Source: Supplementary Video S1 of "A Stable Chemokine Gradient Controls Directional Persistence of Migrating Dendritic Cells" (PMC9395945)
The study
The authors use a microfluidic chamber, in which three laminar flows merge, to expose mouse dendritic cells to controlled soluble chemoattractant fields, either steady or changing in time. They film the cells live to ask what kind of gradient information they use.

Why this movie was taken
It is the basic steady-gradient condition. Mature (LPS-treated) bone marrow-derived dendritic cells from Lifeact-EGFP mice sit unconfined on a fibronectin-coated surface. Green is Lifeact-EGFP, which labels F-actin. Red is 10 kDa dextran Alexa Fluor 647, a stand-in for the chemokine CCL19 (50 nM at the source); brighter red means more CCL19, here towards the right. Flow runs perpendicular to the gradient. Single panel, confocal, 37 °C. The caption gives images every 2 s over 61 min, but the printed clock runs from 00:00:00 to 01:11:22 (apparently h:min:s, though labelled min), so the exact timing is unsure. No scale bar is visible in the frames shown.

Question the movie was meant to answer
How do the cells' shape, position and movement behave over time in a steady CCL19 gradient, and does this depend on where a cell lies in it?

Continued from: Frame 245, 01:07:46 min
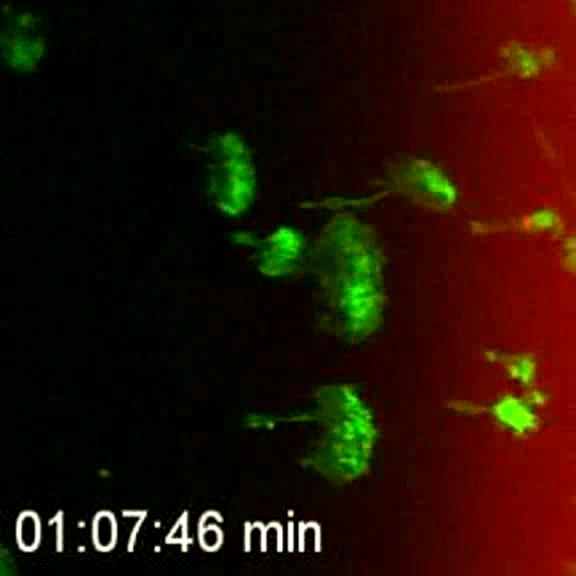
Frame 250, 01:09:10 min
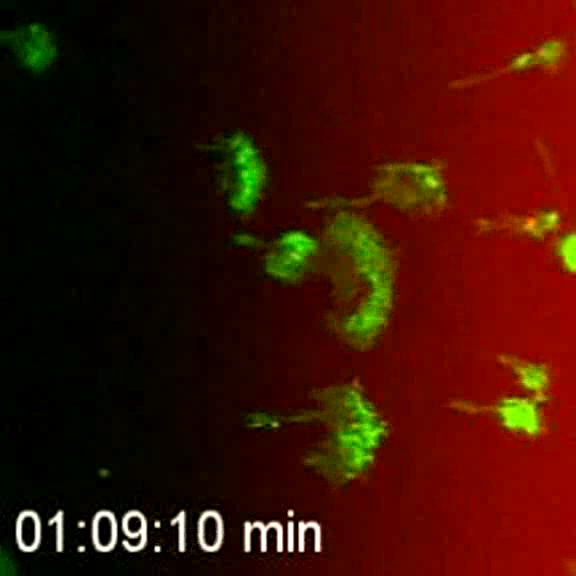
The dendritic cells in the low and rising CCL19 zones mostly hold their up-gradient polarity while dextran continues to swing in and out from frame to frame. The pair's leading mass shows this best: its F-actin gathers into a source-facing crescent that edges forward while its interior empties of F-actin, probably as Arp2/3-driven assembly persists at the front and older filaments are dismantled behind. The trailing body advances too, but its rear knob lags. The fan cell sharpens its F-actin toward the source, stretching its neck from a nearly fixed rear knot. The farthest cell and the tailed newcomer also move up-gradient.

The spiked cell is the exception: its front band breaks up along the rim and its leading edge slips back. It was already unstable, and the swings are too rapid to tie this to any one of them. The upper tailed cell, in higher CCL19, narrows into two F-actin-rich bulges and slides its tail forward, while the foot cell barely advances as the bright intruder re-enters beside it. The formerly two-lobed cell's bud comes into contact with the small cell.

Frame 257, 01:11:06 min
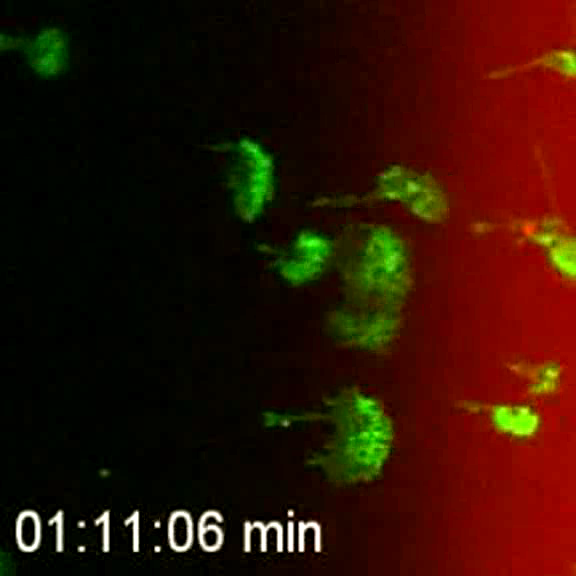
The dendritic cells outside the visible dextran rise keep migrating up-gradient while dextran still swings in and out. The changes are too brief to show how much local CCL19 this movement needs. The pair's leading mass first thins its F-actin crescent in the middle, then refills the interior with a broad meshwork. Its front still edges forward, so actin reorganises without loss of direction. Rears now catch up: the trailing body's knob and the fan cell's knot slide forward. The farthest cell and the newcomer also advance.

The spiked cell pushes a lobe obliquely across the gradient while F-actin collects behind it and its tail tip lags, so its instability persists.

In higher CCL19, the upper tailed cell reaches the field edge with its tail following and the small cell advances. The formerly two-lobed cell briefly bridges to the small cell, then withdraws that protrusion, rounds up and moves back down-gradient by about a third of a cell length, while the intruder presses against the stalled foot cell. These neighbours differ at similar dextran levels, so local dose alone does not explain who moves; loss of the contact could have contributed to the retreat.

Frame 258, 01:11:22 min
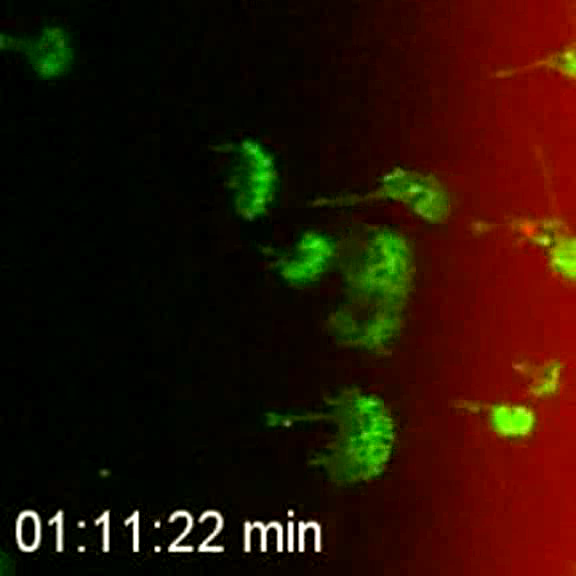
Over these last 16 seconds most dendritic cells keep their source-facing polarity and edge up-gradient, while F-actin is rearranged faster than the cells travel. In the pair's leading mass, the lower meshwork opens into a hollow as the front stays continuous, probably because filaments inside are dismantled while Arp2/3-driven assembly persists at the edge. The newcomer's interior also loses some F-actin. The farthest cell and the upper tailed cell draw their tails slightly forward.

The formerly two-lobed cell instead slips a little further down-gradient, tail included, while the small cell beside it, at similar dextran levels, moves on.

Over the whole movie, cells on the rise generally responded first, but cells far outside the visible dextran later polarised and migrated too. This fits sensing of weak CCL19 differences, with delays set by dose, individual sensitivity or chance. Near the source, stalls and reversals stayed mixed with progress, so the movie does not show a uniform loss of response there.

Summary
These mature dendritic cells read a CCL19 field, probably through CCR7, and crawl by extending F-actin-rich fronts and then freeing their rears from fibronectin. For the first two minutes they reshape without a shared heading. By 00:11 the cells on the dextran rise and near its top move toward the source; the highest cell is already leaving the field, and those on the rise reach its edge by about 00:20. Cells just below the visible rise follow at about 00:20–00:29. Cells deep in the low zone begin at about 00:35–00:48, often after failed protrusions, although until 01:05 the dextran profile drifts outward by much less than a cell width. From then on most cells advance in steps: fronts lead, necks and tails stretch, and adhesions release late. In one low-zone pair the large cell probably pushes past its smaller neighbour, which then follows it. By 01:02 the low-zone cells carry broad fronts facing the source. Near the source, cells stall, restart or turn (00:46–01:11). After 01:05 dextran swings in and out, each excursion lasting about a minute or less; most cells keep their heading, but the swings are too brief to test how robust polarity is.

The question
The movie answers this partly. It clearly shows an initially uncoordinated population becoming polarised and migrating up-gradient (compare 00:00:00 with 00:35:16 and 01:11:22). Position mainly affects when cells start: the rise first, the low zone later. Once moving, the farthest low-zone cell and the fan cell cover distances comparable to cells on the rise (00:51:22 to 01:11:22), while the spiked cell covers about half as much, so pace shows no simple dependence on local dextran. Uniform loss of response near saturation is not shown: the foot cell hesitates, but neighbours advance. Directed progress may fail where the dextran profile flattens. The bright edge cell is probably the one that left by 00:11; still attached to its anchored process, it keeps returning to the edge for the next hour, moving mostly across the gradient. In the paper's Video 2, tracks run straight inward on both flanks of a band-shaped field but turn repeatedly in its centre, which fits. Few cells, losses at the field edge, and linked concentration, slope and exposure time limit the answer. Dextran is also only a stand-in: in collagen, CCL19 and dextran gradients differ in shape (PMC9234131). The movie cannot identify which gradient property the cells read.

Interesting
1. Front shape seems to change with position. Low-zone cells have broad bands across the slope, while the formerly two-lobed cell becomes compact with a thin tail on the rise (00:39:26 to 01:02:46). The small cell there is also compact, but it was small from the start. Higher CCR7 signalling might increase contractility or reduce spreading. Only moderately sure, since this rests on few cells and exposure time could explain it. Test: uniform CCL19 doses, with and without ROCK inhibition.

2. The foot cell carries a persistent dextran-channel clump from the first frames to the end (00:00:00 to 01:11:22), in its rear once it polarises. It is probably endocytosed dextran, perhaps with chemokine and CCR7, and could affect sensitivity; autofluorescence is possible. Fairly sure of the clump, unsure of its role. Test: labelled CCL19, tagged CCR7, endosome markers and dextran-only controls.

3. Low-zone cells start late under a roughly stable field. Slow CCR7 signal integration, chance fronts, or signals from neighbours are possible. Sure of the delay, unsure of the cause. Test: start-time statistics at different densities, CCR7-deficient cells, and flow without CCL19.

